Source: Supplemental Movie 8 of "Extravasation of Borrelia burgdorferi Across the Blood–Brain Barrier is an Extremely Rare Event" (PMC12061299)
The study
The authors perfuse fluorescent Borrelia burgdorferi (Bb), the Lyme disease bacterium, through 3D microvessels made of human stem cell-derived endothelial cells in 150 µm channels in collagen I gel. They film how bacteria interact with the vessel wall, comparing non-tissue-specific (iEC) with brain-specific vessels.

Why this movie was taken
It is one of the example recordings used to explain how individual bacterium-wall interactions were followed and classified. It shows an iEC vessel; no added treatment is mentioned. Magenta is the endothelial cells (CellTracker deep red); green is GFP-labelled Bb (strain B31-A3). The iEC line also carries ZO-1-GFP, a green junction marker. Printed labels put the lumen at the top and the surrounding matrix (ECM) at the bottom, with flow left to right. The study's standard perfusion was 5 × 10^6 Bb per mL at 1 dyne cm^-2. The printed clock runs from 00:00 to 20:00 (mm:ss); 21 frames, so about 1 min apart if evenly spaced. Scale bar 20 µm.

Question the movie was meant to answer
What do individual bacteria at the vessel wall do over time under flow, and where are they relative to the endothelium?

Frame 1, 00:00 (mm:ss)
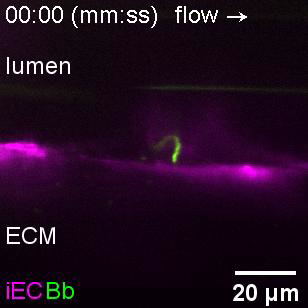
The endothelium here is a monolayer of stem cell-derived cells lining a collagen channel, so any bacterium heading from blood to tissue must first hold on against flow and then cross it. CellTracker shows this lining in side view as a thin sheet with two thicker, brighter stretches, probably cell bodies around nuclei, joined by flattened cytoplasm. Borrelia is a long, thin spirochete whose flagella lie inside the periplasm, so the whole cell bends and undulates as it swims. From other work, its surface adhesins, such as the fibronectin-binding BBK32, form bonds with endothelium that resist shear. The movie asks whether a bacterium at the wall detaches, crawls, stays or crosses.

One GFP-labelled bacterium, roughly 17 µm along its visible length, is at the luminal face. Its brighter end meets or nearly meets the endothelium, while the rest arches into the lumen and its dim end points upstream. A passively tethered filament should trail downstream, so this posture suggests active bending or a recent arrival, though one frame cannot show attachment. The dim end probably lies out of focus or moved during exposure. The streak along the flow deeper in the lumen is probably another bacterium being carried past. No clearly resolved bacterium lies in the matrix; faint specks near the wall could be ZO-1-GFP or debris.

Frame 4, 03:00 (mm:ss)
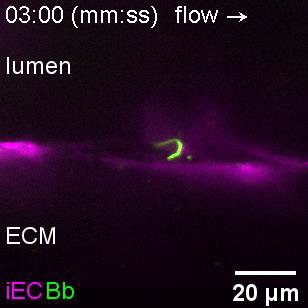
The spirochete is held at the wall for these three minutes rather than passing by. At the study's standard shear, flow a few micrometres above the endothelium should carry a free cell out of view within about a second, so this persistence weakens the recent-arrival reading and favours attachment or shelter. Its bend stays nearly in place while its wall-side end swings about 2 µm upstream, closing the arch into a tighter hook. The change is slow for a swimming Borrelia, though faster undulation between frames would be missed. The upper limb brightens, probably as it comes into focus.

The anchor is not visible. The wall-side end now lies slightly above the sharp endothelial sheet, and both ends point upstream. Hazy CellTracker signal surrounds the bacterium, and a second thin endothelial strand becomes clearer downstream, so it may be held by, or sheltered among, endothelium outside this plane. The speck appearing just downstream could be ZO-1-GFP, debris or bacterial material. The bacterium shows no crossing into the matrix.

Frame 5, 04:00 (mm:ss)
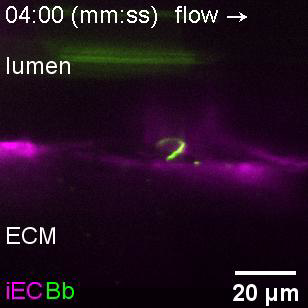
The spirochete still holds its place while flow carries other material past. The long GFP streak about 35 µm into the lumen, parallel to flow, is most likely another Borrelia smeared over some 50 µm during the exposure. This shows the vessel is still being perfused, so the wall bacterium is probably attached or sheltered rather than sitting in a stalled lumen.

Its wall-side end moves by less than about 0.5 µm, while the bend shifts roughly 1 µm downstream and the lower limb straightens into a downstream-leaning strut. That makes this end a candidate tether, although it still lies slightly above the sharp endothelial sheet and no contact is resolved. The upper limb dims, probably tilting out of focus, but still points upstream; this suggests active bending or a second hold on out-of-plane endothelium.

The speck, if the same one, has moved about 3 µm downstream and onto the endothelium, making a fixed junctional ZO-1 spot less likely. The bacterium remains luminal.

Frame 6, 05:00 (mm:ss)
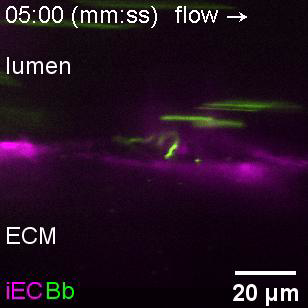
A second Borrelia joins the wall-bound one. A dim, undulating GFP filament about 13 to 15 µm long now lies just upstream, nearly touching the hook, where nothing was visible a minute earlier, and the area of bacterial GFP here rises by about half. A new filament of full cell length cannot be made by division within a minute, so this is most likely an arrival from the flow, although a cell tilting into focus is possible. Several other bacteria streak past in the same frame, two of them within about 15 µm of the wall, so more cells were passing within reach. The newcomer's resolved waves set it apart from those straight streaks, so it is moving slowly or held, either by the first bacterium or by endothelium outside this plane.

The first bacterium keeps its hold while still changing shape. Its wall-side end stays within about 1 µm, while the bend shifts roughly 2 µm upstream and away from the wall and the lower limb steepens. Passive drag would push the bend downstream, so flagella-driven bending or an out-of-plane second contact is more likely.

A small CellTracker-positive spot lies beside the lower limb, possibly an endothelial protrusion or fragment. The downstream speck has barely moved in this minute. The resolved bacteria all remain luminal.

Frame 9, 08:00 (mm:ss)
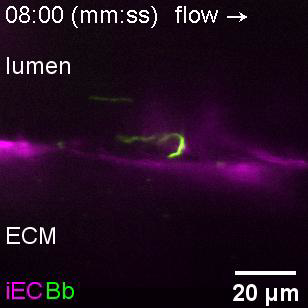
Two Borrelia now stay at the wall together. The newcomer keeps its place for three minutes, its upstream end moving only about 1 µm, so it has adhered or is held by its neighbour. At 07:00 its near end rises beside and above the hook's upper limb with a gap between them, which fits two separate cells lying side by side. By 08:00 the two dim, overlapping ends look nearly continuous, probably because one lies over the other in a single optical plane. Contact between cells, attachment of each to endothelium, or both could hold the newcomer.

The first bacterium flexes around a nearly fixed point. Over the three minutes its wall-side end moves about 1 to 1.5 µm, while the lower limb straightens upright, then bows about 2 µm downstream by 07:00 and stays bowed. Drag on a tethered segment could produce that bow, though flagellar bending probably contributes. The limb now meets the small CellTracker-positive spot, a possible second contact, but one plane cannot prove adhesion.

The speck near the wall does not stay put: similar specks appear at shifting positions, so it is probably loose or replaced by others. The endothelial sheet shows no visible gap, and both bacteria remain luminal.

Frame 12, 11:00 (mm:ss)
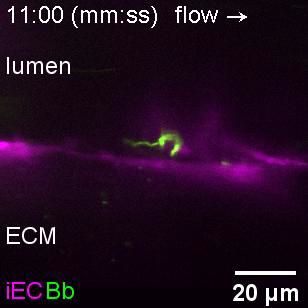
The two bacteria become closely engaged. The newcomer's upstream end moves about 2 µm toward the hook between 08:00 and 10:00, and from 10:00 its thin body visibly meets the arch, whose upstream side turns thick and bright. The abrupt step from one thin filament to a thick arch fits two cells overlapping or entwined there better than one uniform cell, though a change of focus along the length could add to it. Flow would press the newcomer downstream against its neighbour, and flagellar rotation could wind the two together; neither cause is visible.

The first bacterium remains held: its wall-side end stays within about 1 µm, but between 09:00 and 10:00 the bowed lower limb swings upright, then bends downstream again by 11:00. This back-and-forth is easier to explain by flagellar bending than by drag alone, though a push from the newcomer or an unseen change in attachment could contribute. The CellTracker-positive spot stays beside the lower limb, so it remains a candidate support.

At 10:00 a banded GFP patch appears about 5 µm above the arch and just upstream of it, and is gone by 11:00. It was probably another bacterium moving during the exposure, and the bacterial area at the wall does not grow, so it did not stay. The matrix contains only small, changing specks, and neither wall-held bacterium shows crossing.

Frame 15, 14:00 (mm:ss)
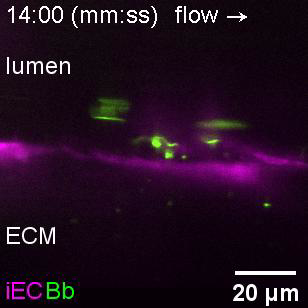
The entangled bacteria reorganise abruptly after slow flexing. At 12:00 the hook is intact; by 13:00 its upstream side gathers into a bright knot, the lower limb blurs into a blunt bar, and a thin prong emerges on the downstream side. Meanwhile the upstream filament shortens, its end having moved about 3 µm downstream since 11:00. The newcomer is therefore probably sliding across its neighbour with the flow. By 14:00 a rounded mass about 3.5 µm wide remains, with a compact spot near the old wall-side end, joined loosely by thin strands. The first bacterium probably coiled or turned partly end-on to the focal plane, still held within about 1.5 µm of its earlier contact. Stressed Borrelia can form round bodies in other work, but that change or breakage is unproven here.

New GFP signals above and downstream could be arrivals or pieces; their origin was not captured. The banded luminal patch spans only about 13 µm along the flow, so that bacterium was moving slowly or briefly held, and steady flow cannot be assumed.

A bright speck in the matrix persists from 13:00 and lies about 3 µm deeper, making it a candidate bacterium seen in cross-section, or debris. No crossing was seen.

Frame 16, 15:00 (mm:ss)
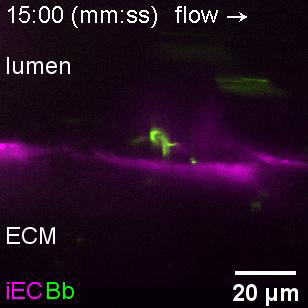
The first spirochete uncoils without letting go, so the previous minute's rounding was probably a reversible change of posture. The knot opens into a small loop, and the spot near the wall lengthens back into a lower limb continuous with it. This argues against the round-body and breakage alternatives. The wall-side end has moved about 1.5 µm upstream in this minute and roughly 2.5 µm since 11:00, still just above the sharp endothelial sheet, while the loop sits about 2 µm farther into the lumen. Flagellar bending around a contact that slips or is renewed fits better than a perfectly fixed tether.

The prong now joins the lower limb, pointing downstream. Because a single Borrelia does not branch, and the upstream filament has faded and shortened as the prong appeared, the prong is probably the leading end of the second bacterium lying across the first; a crossing fold of the first cell is the alternative.

The short filament downstream is gone, so it did not establish a lasting hold. The matrix speck has dimmed or been replaced by a fainter one about 3.5 µm upstream, weakening its case as a lodged bacterium. No crossing is seen.

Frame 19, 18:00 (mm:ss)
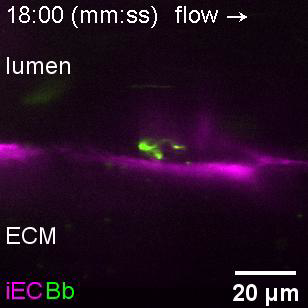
The pair is now shifting its hold, with the first spirochete creeping upstream along the luminal surface while folding down toward it. Its wall-side end moves about 2 µm upstream in three minutes. The knot forms by 16:00, rocks back slightly at 17:00, then ends nearly 4 µm upstream and closer to the endothelium. The brightest part of the nearest endothelial cell body stays within about 0.5 µm over the same minutes, so simple carriage by that cell does not explain the creep. Movement against flow suggests flagellar activity with short-lived bonds replaced nearby, although pivoting around an out-of-plane contact or movement of the thin endothelium directly beneath is also possible.

The downstream prong separates from the lower limb by 16:00, exposing a thin arc running back toward the knot, while the upstream filament all but disappears. The apparent branch was therefore a crossing, and the second bacterium has probably passed over the first so that most of it now trails downstream; a long fold of one cell is less likely. The wall-side end remains just above the sheet, with no crossing seen.

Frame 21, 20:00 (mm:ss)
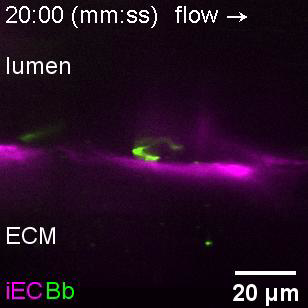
The two bacteria end the movie still attached on the luminal side, the brighter one unfolding while its upstream creep slows. By 19:00 its knot opens into a V whose bend lies about 1.5 µm farther upstream and closer to the wall, and over the next minute it barely shifts. The wall-side limb, about 7 µm long, now lies along the endothelium, nearly touching it, which could allow more adhesin bonds. CellTracker signal in the sheet beneath it strengthens, so endothelium may be thickening there or moving into focus. The thin arc runs from near the bend to a trailing tip that hardly moves, fitting a second bacterium lying over the first and streaming with the flow, though which strand belongs to which cell is not resolved.

At 20:00 another GFP filament lies just above the upstream cell body, its brighter end near the wall and its dimmer end trailing downstream, as a tethered bacterium might. One frame cannot establish a hold. A bright speck about 25 µm into the matrix may be a bacterium in cross-section or debris, but no crossing was seen. The record is therefore prolonged luminal attachment with flexing and slight movement, and the eventual outcome, release or transmigration, lies beyond the recording.

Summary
A Borrelia in blood must hold on against flow before it can cross the endothelium. CellTracker shows the lining as a thin, apparently unbroken sheet, and one GFP-labelled spirochete is already at its luminal face at 00:00 and stays for all 20 minutes. Until 11:00 its wall-side end stays within about 2–3 µm while the arch opens, bows and tightens. Surface adhesins probably hold it while periplasmic flagella bend the body, but neither is visible, and drag or out-of-plane contacts may contribute. At 05:00, as several bacteria pass close to the wall, a second undulating filament appears just upstream and remains, so a second bacterium has most likely adhered beside the first. The two meet visibly by 10:00. From 13:00 the upstream filament shortens as a thin prong emerges downstream, so the newcomer probably slides across its neighbour. The first cell gathers into a knot at 13:00–14:00, reopens at 15:00, then creeps upstream and folds toward the wall, with one limb lying along it at 20:00. Its wall-side end moves about 4 µm upstream between 11:00 and 18:00. From 15:00 the nearest endothelial cell body has stopped shifting, so carriage by that cell is not enough to explain the last part of this creep.

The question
The movie partly answers it. Two bacteria stay on the luminal side, one for the whole 20 minutes and one for the last 15; they neither wash away nor cross while filmed, as 00:00, 05:00, 11:00, 15:00 and 20:00 show. The movie's caption gives the same account: the first was already attached and is left out of the analysis, the second adheres at about 5 minutes, and its outcome is unknown because imaging ends. In mouse venules, stationary Borrelia usually stay for at least two minutes, 10 on average, often with one more mobile, probing end (PMC2408724), so this long hold with flexing is in keeping. The streaks at 04:00 and 05:00 show that others are carried past. The anchor is never resolved, and the wall-side end usually lies slightly above the sharp sheet. Active crawling is likely for part of the late shift but unproven. Bright matrix specks at 13:00–14:00 and 20:00 may be debris or bacteria in cross-section, and no entry was captured. Two cells in one plane cannot show how common each behaviour is.

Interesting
1. The first bacterium coils and reopens without letting go (12:00–15:00). Reversible folding could lower drag or bring new surface to the wall. I am confident of the shape change, not its purpose. In mice, BBK32 mediates initial tethering and dragging, and stationary adhesion is mechanistically distinct (PMC2542414). Fast volumetric imaging of motile and flagella-deficient (flaB) strains, with and without BBK32, would separate swimming, capture and firm adhesion.

2. An attached bacterium may catch another. The newcomer settles at 05:00 against the one cell already on this stretch of wall, and the two then overlap. I am fairly confident there are two cells, because a full-length filament appears within one minute and the bacterial area rises by about half. Whether the first cell captured the second, or both simply prefer the same endothelial site, is open. Two differently labelled strains, and comparing arrivals beside attached cells with arrivals on bare wall, would tell.

3. Both endothelial cell bodies shift upstream, by roughly 4–7 µm, mostly in the first 10–15 minutes, while the first bacterium initially stays in place. The two bodies move by different amounts, and a faint matrix speck and a hazy CellTracker structure keep their positions, so whole-sample drift is an unlikely explanation. The cells may be migrating or changing shape against flow, as endothelial cells can under shear in other work; a change of focus on a sloping cell is also possible. Beads fixed in the collagen would settle this, and stopping flow would test shear dependence.

